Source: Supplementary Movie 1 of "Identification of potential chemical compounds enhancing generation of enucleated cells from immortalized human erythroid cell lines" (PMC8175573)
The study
The authors work with HiDEP-1 (HiDEP), an immortalized human erythroid cell line made from induced pluripotent stem cells by expressing HPV E6/E7. Such lines are a possible source of red blood cells made outside the body, but rarely lose their nucleus. The authors screened chemical compounds for effects on this, using imaging.

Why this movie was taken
To follow living HiDEP cells directly during treatment with Fluoro-SAHA, a histone deacetylase inhibitor, rather than relying on end-point dye measurements. Yellow is Kusabira Orange, a fluorescent protein coupled to E6/E7 expression and present in all viable HiDEP cells; red is NucRed Live 647, a nuclear dye. The colours are overlaid on a grey transmitted-light image in a single panel. Imaged on a Celldiscoverer 7 at ×20. The movie description gives one image every 6 min, but the methods say every 16 min for 48 h, so the interval is uncertain; no clock is printed. The dose for this movie is not stated (15 µM in the related figure). Scale bar 10 µm.

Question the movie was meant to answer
How do the shape of the cell and the position of its nuclear signal change over time during treatment?

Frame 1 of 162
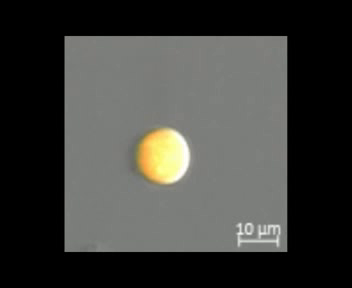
This HiDEP-1 cell is a living, still nucleated erythroid precursor held at an immature stage: E6 and E7 disable p53 and Rb, so it keeps dividing rather than completing maturation. In normal human erythropoiesis, the late erythroblast condenses its chromatin, leaves the cell cycle and moves its nucleus to one side. Actomyosin contraction, microtubules and vesicle traffic then help push the nucleus out in a thin membrane coat, the pyrenocyte, leaving a reticulocyte. Histone deacetylases contribute to that condensation, and in mouse erythroblasts HDAC2 loss blocks enucleation; deacetylase inhibitors also reduce it, even after cell-cycle exit (PMC4646491). What Fluoro-SAHA will do here is therefore not obvious. It could drive differentiation and cell-cycle exit, polarize the nucleus, or kill the cell, and apoptosis can also shrink and displace nuclei.

At the start, the cell is a smooth sphere about 14 µm across, without blebs, constriction or protrusion, as expected for a non-adherent, unpolarized precursor. Kusabira Orange fills it, consistent with viability and an intact membrane. NucRed can be read only as a deeper mixed tone along one flank, because the overlay is saturated over much of the rest of the cell, where transmitted light also brightens the edge. The size and position of the nucleus therefore cannot be judged from this crescent, and it is not evidence of nuclear polarization.

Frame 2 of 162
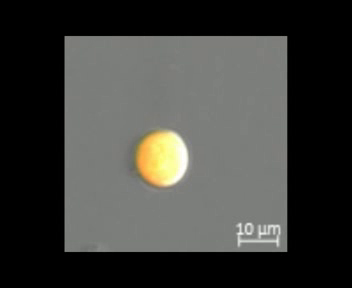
The cell has not visibly entered a new state over this single interval, whether 6 or 16 minutes. It keeps its diameter of about 14 µm and its smooth, near-round outline, so its cortex shows no sign of the local contraction that would raise a bleb, a furrow or a nuclear bulge. Its displacement of less than a micrometre fits passive drift of a non-adherent cell. Kusabira Orange still fills it, so the membrane is still holding in its cytoplasmic protein.

The deeper NucRed-mixed tone stays on the same flank and the interior mottling shifts only faintly, too little to show that the nucleus has moved or condensed. This stillness is unsurprising: a deacetylase inhibitor can raise histone acetylation within minutes to hours in other cells, but the resulting changes in transcription, cell cycle and cytoskeleton generally take hours. Any early acetylation here would be invisible to these two markers.

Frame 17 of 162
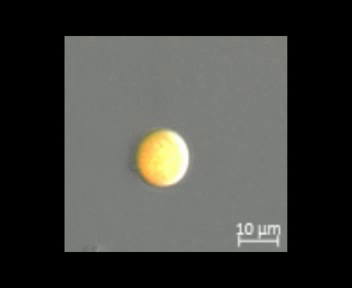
The cell stays intact, spherical and unpolarized, with no readable movement of its nucleus. The file shows each recorded image about five times, so frames 2 to 17 span only two intervals (12 min at 6 min, 32 min at 16 min), a short time for gene expression to act. The NucRed-mixed crescent keeps its place and extent along the same flank and only weakens slightly, so nothing shows the nucleus shifting or turning. Because the overlay is saturated elsewhere, a modest nuclear movement could also go unseen.

The cell keeps its diameter near 14 µm and forms no bleb, furrow or bulge, so neither division, apoptotic shrinkage nor nuclear extrusion is visible. If the inhibitor is already altering chromatin or transcription, the cortical actomyosin has not yet visibly reshaped the cell.

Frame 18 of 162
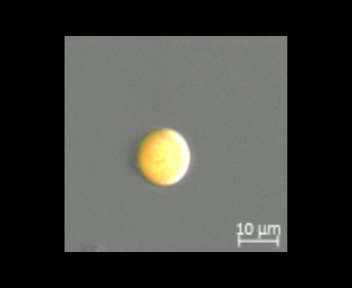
The nucleus shows no sustained move toward one pole over this single interval. The NucRed-mixed tone weakens along the whole flank where it was strongest, and a small deeper patch appears near one end. A steadily polarizing nucleus should carry the signal one way, whereas a general weakening with a faint patch fits better with a slight roll of this non-adherent cell, a nucleus turning in place, or simple image-to-image variation.

The cell drifts by under a micrometre, keeps its diameter near 14 µm and its smooth outline, and still holds its Kusabira Orange. Its cortex is therefore probably under fairly even tension, with no focused contraction, and its membrane remains intact. Any chromatin response to the deacetylase inhibitor remains unresolved here, because NucRed shows no clear compaction.

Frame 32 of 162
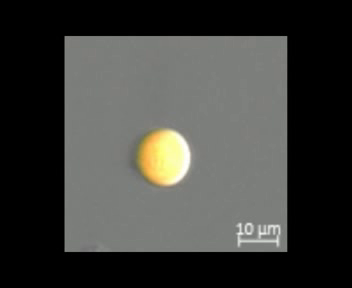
The nucleus still shows no sustained move toward one pole, and the cell remains a non-polarized sphere about 14 µm across over these two intervals (12 min at 6 min, 32 min at 16 min). The small NucRed-rich patch near one end is gone in the next image, by frame 23. A smoother, more even band along the original flank replaces it and is still there at frame 32. A patch seen in only one image fits variation, or a slow roll of the cell or a turning nucleus, better than directed migration. The remaining band lies on the shadowed side in transmitted light, so much of it may be shading rather than nuclear position.

The cortex forms no bleb, furrow or bulge, and the retained Kusabira Orange argues against membrane rupture. The cell also shows no sign of mitosis or apoptotic shrinkage. Acetylation-driven changes in gene expression could be under way by now, but they have not visibly reached the cytoskeleton or compacted the chromatin.

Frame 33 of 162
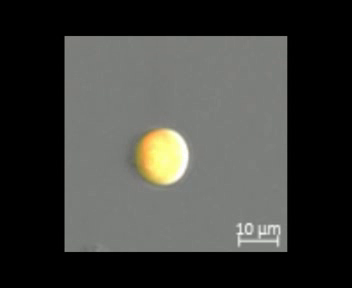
The nucleus probably changes its orientation or position slightly, but the cell still shows no polarization. Within this single interval, the even NucRed-mixed band from the last note narrows, fades from one end of the flank and deepens at the other, close to where the transient patch appeared earlier. The transmitted-light shadow stays where it was, so shading alone cannot explain this redistribution. A roll of the whole cell, or a nucleus turning in its cytoplasm, remains the simplest reading; a small offset between channels as the cell drifts could also create such an edge. Directed nuclear migration would require the asymmetry to persist and grow.

The cell drifts by about half a micrometre, stays near 14 µm across, and keeps its Kusabira Orange and smooth outline. Its cortex is therefore not visibly contracting at the NucRed-rich end, as extrusion would require, and it shows no blebbing or shrinkage suggesting apoptosis.

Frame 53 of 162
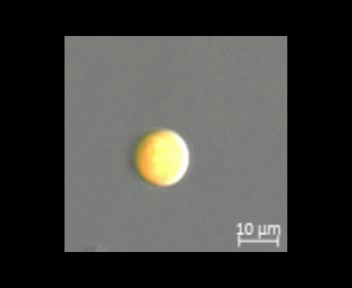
The nucleus still has not committed to a pole, although it or the whole cell may have turned slowly over these four intervals (24 min at 6 min, 64 min at 16 min). The NucRed-rich zone spreads from one end of the flank into a more even band by about frame 43, stays broadly so to frame 50, then deepens toward the opposite end by frame 53. The bias noted at frame 33 therefore did not persist or grow, which argues against directed nuclear migration. A thin rim richer in Kusabira Orange now lies at the end the NucRed left; that pairing could be cytoplasm beside a turned nucleus, but a small offset between channels would look the same.

The cell remains a smooth sphere about 14 µm across and retains Kusabira Orange. Cortical actomyosin has therefore produced no visible bulge or furrow, and the cell shows no apoptotic shrinkage. Any inhibitor-driven change in chromatin or gene expression remains below what these markers reveal.

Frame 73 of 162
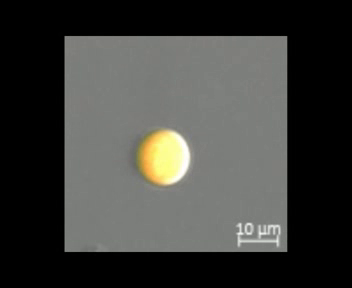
The cell remains in a holding state: alive, rounded and not visibly polarized over these four intervals (24 min at 6 min, 64 min at 16 min). The NucRed-mixed band loses its mottled inner border and becomes a smoother, slightly narrower crescent by frame 73, without forming the compact mass expected of a condensed nucleus. My earlier preference for a slow roll now looks too strong: a rolling cell should carry an off-centre nucleus around, yet the band has stayed on the shadowed flank, so shading or channel offset probably contributes much of it.

The cell retains Kusabira Orange and a diameter near 14 µm, with no bleb or furrow. It has not divided, but only about 1.5 h (6 min) or 4 h (16 min) has been recorded since the start, probably well under one cell cycle. In other cells, deacetylase inhibitors induce p21 and slow the cycle even without p53, though E7 can blunt that brake. Such a short window says nothing about whether this cell has arrested.

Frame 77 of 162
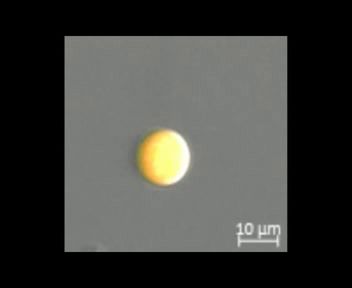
The cell shows nothing new here, because frame 77 repeats the image recorded at frame 73 and no further biological time has passed. That image shows a smooth sphere about 14 µm across that keeps its Kusabira Orange, so its membrane was intact and its cortex showed no local contraction. It had taken no visible step toward division, nuclear extrusion or death.

The unchanged NucRed-mixed crescent adds no evidence about where the nucleus lies. Nor does this stretch show that the cell is stable: any change in the cortex that begins after the image at frame 73 would appear only in the next recorded image.

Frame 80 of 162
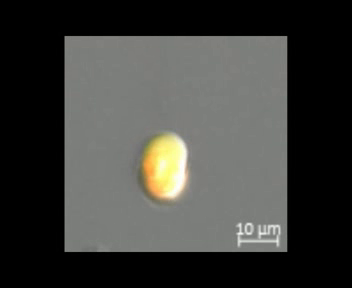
The cell has left its holding state and broken its spherical symmetry. Within a single interval (6 or 16 min) it elongates from about 14 µm across to roughly 18 by 12 µm, with a shallow waist on one flank. Frames 78 to 80 repeat one image, so they do not show whether this form is a brief passing stage or a pause. Such a shape needs uneven cortical tension, probably from actomyosin contracting around the middle. Estimated volume changes little, so this is reshaping rather than gross apoptotic shrinkage.

The nucleus is probably now biased toward one end: the NucRed-mixed tone rises steadily along the cell into that half, while the other end looks richer in Kusabira Orange. It also edges the formerly bright flank beside the waist, which fixed shading alone cannot explain. This fits early nuclear polarization, but no nucleus has been extruded. Early cytokinesis also gives elongation and a waist, though no two separate NucRed masses are resolved; tilt or an overlapping second cell remains possible.

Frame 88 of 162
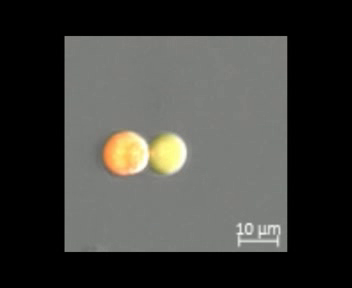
The cell has separated its nucleus from much of its cytoplasm, giving two joined bodies with unequal nuclear signal. Within one interval (6 or 16 min), between the image at frame 80 and the next at frame 83, the waist deepens into a narrow junction. NucRed stays in the larger body, about 11.5 µm across, while the 10 µm body holds Kusabira Orange with little visible NucRed. Together they roughly match the original volume, which favours partition over a second cell arriving.

Ordinary cytokinesis should put NucRed in both daughters, so this looks more like enucleation, probably driven by an actomyosin constriction. It is atypical, though: the nucleated body keeps abundant cytoplasm, unlike a thinly coated pyrenocyte. A large cytoplasmic bleb remains possible, but neither body fragments or loses Kusabira Orange.

One interval later, at frame 88, the pair has pivoted and the nucleated body has rounded up, as if cortical tension relaxes evenly. They still touch, so membrane scission is unproven. From sphere to two bodies took at most two intervals (12 or 32 min), so the waist closed without a long pause.

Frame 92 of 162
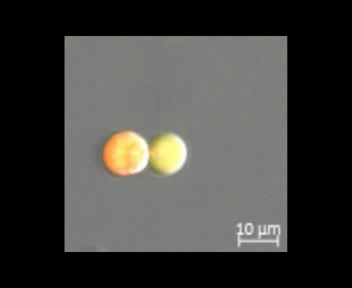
The two bodies show no new behaviour here, because frame 92 repeats the image recorded at frame 88; the nucleus is confined to one of them in both. The nucleated body measures about 11.5 µm and its partner about 10 µm, and neither has visibly lost Kusabira Orange, so both membranes appear sealed. Dynamic blebs in other cells usually retract within one to two minutes (PMC4632591). This partner appears in two successive images, frames 83 and 88, and so has probably lasted at least one interval (6 or 16 min). That weakens the bleb reading, but does not yet show a lasting body.

A small NucRed-tinted spot lies where the bodies touch. It could be a thin tether or trapped nuclear material, but blur or overlap from the nucleated body would look the same, so scission remains unproven. NucRed is still spread broadly and mottled through the nucleated body, with no compact mass resolved, so the tightly condensed nucleus of a normal pyrenocyte is not evident.

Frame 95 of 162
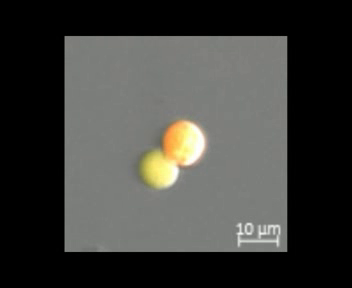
The nucleated and anucleate bodies turn together by roughly 130° and shift about 6 µm within this single interval (6 or 16 min), with no sign that the nucleus has re-entered the cytoplasmic body. A non-adherent pair is probably swung by fluid movement; an abrupt cortical relaxation is possible but less likely, since both bodies keep their approximate sizes.

Remaining paired through such a turn suggests a tether or membrane adhesion, although they could have parted and met again between images. Their centres now lie closer in projection, about 9 rather than 10 µm apart, so the pair is probably tilted or in broader contact, which hides the junction and leaves scission unproven.

The partner still holds Kusabira Orange and shows almost no NucRed beyond the contact when viewed from this new angle, strengthening the case that it lacks a nucleus. The NucRed crescent, however, stays on the shadowed flank instead of turning with its body, so it still cannot locate the nucleus within it.

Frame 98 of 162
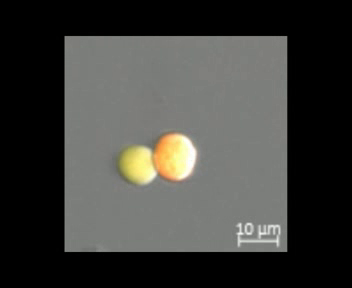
The nucleated body's cortex is becoming mechanically uneven, while its anucleate partner stays smooth and round. Over this single interval (6 or 16 min), the nucleated body goes from nearly round to slightly elongated, about 10.5 by 12.3 µm, with a blunt corner on the side away from the partner. Local actomyosin tension, or a nucleus pressing on the cortex, could cause this; a tilted view could mimic the elongation. It is too mild to call blebbing or a second furrow.

The pair swings about 35° and stays together, so the bodies are probably adherent or tethered. This angle shows a broad contact, with the nucleated body's edge continuing across it and the NucRed-tinted spot no longer distinct. That spot was therefore probably overlap rather than trapped nuclear material. A continuous edge favours two membrane-bounded bodies pressed together, but a thin bridge could be hidden. The partner keeps its 10 µm size and Kusabira Orange with little NucRed, so nucleus and cytoplasm remain partitioned.

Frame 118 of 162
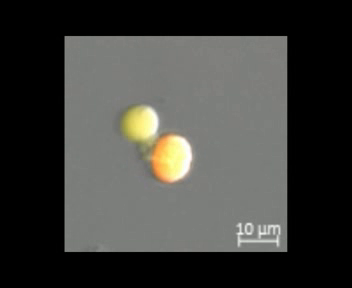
The anucleate body actively remodels itself without a nucleus. Over these four intervals (24 min at 6 min, 64 min at 16 min), each new image shows a different shape: a bean by frame 105, a waisted dumbbell at 108 to 111, lobes of roughly 8.5 and 5.5 µm by 115, and by 118 again a sphere of about 9.5 µm. Its summed Kusabira Orange stays nearly constant while the small lobe disappears, so most of that lobe was drawn back in rather than shed. Inherited actomyosin could do this; nascent reticulocytes are also lobed and deformable, but late apoptotic blebbing remains possible.

A crumpled cluster, weak in Kusabira Orange, now bridges the bodies, whose centres have moved to about 12 µm apart. It may be a small shed remnant or a stretched tether, so complete scission remains unproven. The main anucleate body shows little NucRed in any view, strengthening the partition. The nucleated body remains intact but angular, without visible compaction of its nucleus.

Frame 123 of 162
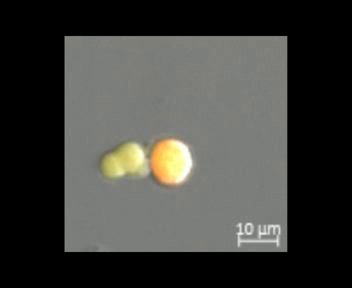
The anucleate body reshapes again, so it can still switch between a sphere and a lobed form without a nucleus. Within this single interval (6 or 16 min), the 9.5 µm sphere becomes two joined lobes of roughly 7.5 and 6 µm while the pair swings about 50°. Both lobes are narrower than the earlier sphere, so a turned view alone cannot explain the change. Residual actomyosin squeezing a compliant cortex is one cause; late apoptotic blebbing is another.

Kusabira Orange looks dimmer in this body, but its summed signal changes by only about 2%, so the thinner lobes simply hold less of it along the light path and no sizeable leak is evident. NucRed remains scarce there, supporting the partition. The pale cluster still sits at the contact, leaving scission unresolved, while the nucleated body keeps its strong signal and becomes slightly rounder.

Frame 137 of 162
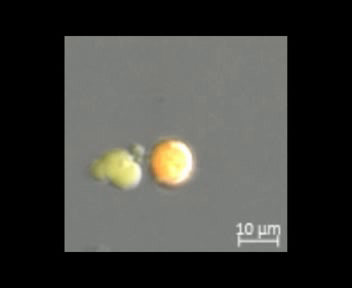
The anucleate body has come away from the nucleated one, the best evidence so far that membrane scission is complete. Over these two intervals (12 min at 6 min, 32 min at 16 min), the bodies stay close in the image at frame 128, then by frame 133 a gap of about 2 to 3 µm lies between them. A tether too thin to resolve remains possible.

The pale cluster leaves with the anucleate body as a few beads, so my idea at frame 118 that it was a tether between the bodies now looks less likely. It is probably membrane remnant or vesicles, poor in Kusabira Orange because they are thin or leaky. Nascent reticulocytes shed vesicles, but so do dying cells.

The anucleate body turns and becomes bean-shaped by frame 128, then has a main lobe of about 9 µm and a smaller far lobe by 133. This fits a compliant cortex with residual actomyosin, though late apoptotic blebbing would look similar. It still holds Kusabira Orange with little NucRed, so its membrane is largely sealed. The nucleated body stays intact, without a resolved condensed nucleus.

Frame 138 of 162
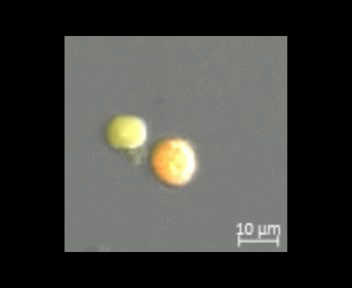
The anucleate body now moves independently of the nucleated one, which strengthens the case for completed scission. Within this single interval it swings roughly 9 µm around its neighbour, while the nucleated body shifts by less than a micrometre. A gap of about 2 to 3 µm remains between them. Because their separation changes little, a fine unresolved tether could still act as a pivot.

The anucleate body also loses its lobes and becomes a smooth, slightly flattened spheroid of about 10 by 9 µm. Its cortex probably drew the lobes back in, as it seemed to around frame 118, although an end-on view could hide one. Its Kusabira Orange brightens again, as expected of a thicker body, so the dimming at frame 123 was probably thinning rather than leakage. NucRed remains scarce there. The pale beads travel with it, so they belong to this body.

The nucleated body becomes slightly elongated but stays intact, without visible nuclear compaction.

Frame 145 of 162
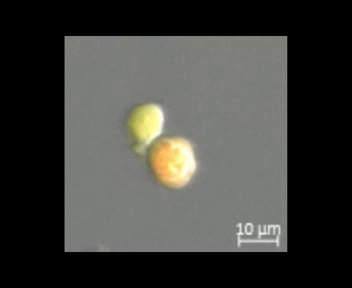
The anucleate body drifts back against the nucleated one, so the separation I described at frame 137 did not last, although nucleus and cytoplasm remain partitioned. Within a single interval (6 or 16 min), between the images at frames 138 and 143, the anucleate body moves about 6 µm and closes the gap. Drift followed by surface adhesion could do this, but so could a fine tether pulling back, so completed scission is likely rather than proven.

The anucleate body changes from a flattened spheroid to a pear about 10 by 9 µm, tapering toward the contact and its pale cluster. Adhesion or residual cortical tension could draw out that end; a turned view may contribute. It keeps Kusabira Orange and shows little NucRed.

The nucleated body becomes more angular, with a blunt corner away from its partner, and slightly larger. Its NucRed looks patchier but forms no single compact mass, so uneven cortical tension is better supported than nuclear condensation.

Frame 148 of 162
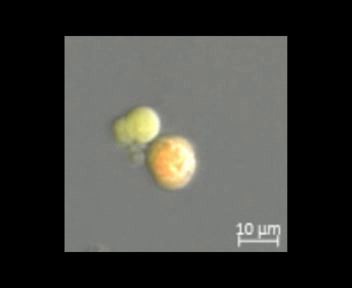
The anucleate body bulges out a second lobe again, so its cortex is still changing shape about 1.3 h (6 min) or 3.5 h (16 min) after the two bodies were first seen apart in form at frame 83. Over this single interval, the pear becomes a main lobe of about 9 µm with a smaller one of 6 to 7 µm facing away from the nucleated body. Residual actomyosin squeezing a compliant membrane could cause this, as could late apoptotic blebbing; a turn exposing a hidden lobe may contribute. Both lobes hold Kusabira Orange and show little NucRed, so the partition persists and the main membrane is largely sealed.

The pale cluster now hangs from this body as several beads, the largest about 3.5 µm. They may be newly shed vesicles, or the same remnant spread into view; their weak Kusabira Orange fits thin or leaky membrane.

The nucleated body rounds, softening its blunt corner, and now measures about 12.5 µm against about 11 µm at frame 137. Its NucRed mottling keeps the same arrangement, so turning does not explain this; swelling with an evenly tensed cortex is more likely.

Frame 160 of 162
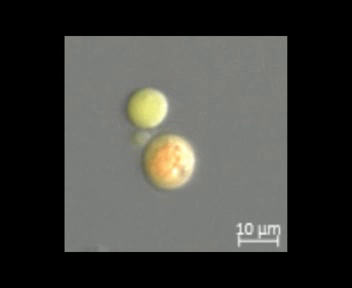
The anucleate body draws its lobes in again and parts from the nucleated one, so the adhesion since frame 143 was reversible. Over these two intervals (12 min at 6 min, 32 min at 16 min), the two-lobed form becomes a bean in the image at frame 153, then a 10 µm sphere at frame 158. Its summed Kusabira Orange stays roughly constant, so its cortex probably pulled the lobes in rather than shedding them. This recovery, with retained Kusabira Orange and little NucRed, favours a compliant, sealed anucleate body over progressive apoptotic fragmentation.

A gap of about 2 µm or more separates the bodies, but the pale remnant lies across it and could still link them, so complete scission is likely, not proven.

The nucleated body rounds up to about 13 µm, from about 11 µm at frame 137. That is an increase of roughly half or more in volume within five intervals (30 or 80 min), too fast for ordinary cell growth, so swelling or flattening is more likely, though focus may contribute. Its Kusabira Orange also thins, as dilution would predict. A clearer Kusabira Orange rim now surrounds its patchy NucRed, without compact condensation.

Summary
The HiDEP-1 cell begins as an unpolarized, nucleated erythroid precursor with a near-spherical, evenly tensed cortex. The file shows each recorded image about five times, so its 162 frames hold about 33 images, spanning 3.2 h at 6 min or 8.5 h at 16 min. The cell stays spherical through the image ending at frame 77 (1.5 or 4 h), neither dividing nor extruding its nucleus. The next image (frame 78; 1.6 or 4.3 h) shows elongation and a waist. One interval later (frame 83) it has become two joined bodies: a larger one keeping the NucRed signal and a smaller one holding Kusabira Orange with little NucRed. Actomyosin constriction probably drives this, but no marker reports it.

The anucleate body then alternates between sphere, bean and two-lobed forms (frames 103-158), parting by frame 133 (2.7 or 7.2 h), touching again by 143 and parting again by 158. It retains Kusabira Orange, so its membrane is largely sealed. At the end (frame 158 onward) it is a 10 µm sphere, while the nucleated body has enlarged to about 13 µm. When the drug was added is not stated, so the delay cannot be tied to inhibitor-driven gene expression, and neither expression nor acetylation was observed.

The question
The movie answers this partly. Shape change is clear: the cell stays spherical (frames 1-77), elongates and gains a waist (78), then separates into two unequal bodies (83-88), all within two intervals (at most 12 or 32 min). The nuclear signal shows no reliable polarization before that, because the overlay is saturated over much of the cell and the NucRed crescent stays on the shadowed flank; it is probably biased toward one end at frame 78. From frame 83 it is confined to one body, and frames 123 and 160 confirm this from other angles.

This resembles enucleation, but the nucleated body keeps abundant cytoplasm and no compact nucleus is resolved. Asymmetric division, shedding of cytoplasm or apoptosis are not fully excluded, nor is a thin tether. The paper's other movie shows a second treated cell from which several small anucleate bodies appear, so the outcome varies even with treatment. With no untreated control movie, this cell cannot establish that the inhibitor caused it.

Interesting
1. The nucleus and cytoplasm separate without visible nuclear compaction, leaving abundant cytoplasm around the nucleus (frames 88, 160). This may be furrow-like pinching that bypasses normal pyrenocyte formation. Confidence in the partition is high, in the mechanism low. Confocal imaging of labelled histone, myosin and membrane, with glycophorin A and band 3 sorting, would test it.

2. The anucleate body repeatedly forms lobes and draws them in (frames 103-118, 123, 148-158), often changing form from one image to the next, while its summed Kusabira Orange stays within about 6%. Residual actomyosin in a compliant, reticulocyte-like cortex could do this, as could late apoptotic blebbing. I am confident of the shape changes, moderately of a contractile cause. Faster imaging with myosin and caspase inhibitors and annexin V would separate these.

3. The nucleated body enlarges from about 11 to 13 µm, mostly after frame 137, roughly half or more added volume in five intervals (30 or 80 min), with patchy NucRed. That is too fast for ordinary growth, so swelling, perhaps before death, or flattening is more likely. Confidence is moderate because focus may contribute. Volume imaging and a membrane-impermeant dye, with longer tracking, would decide.

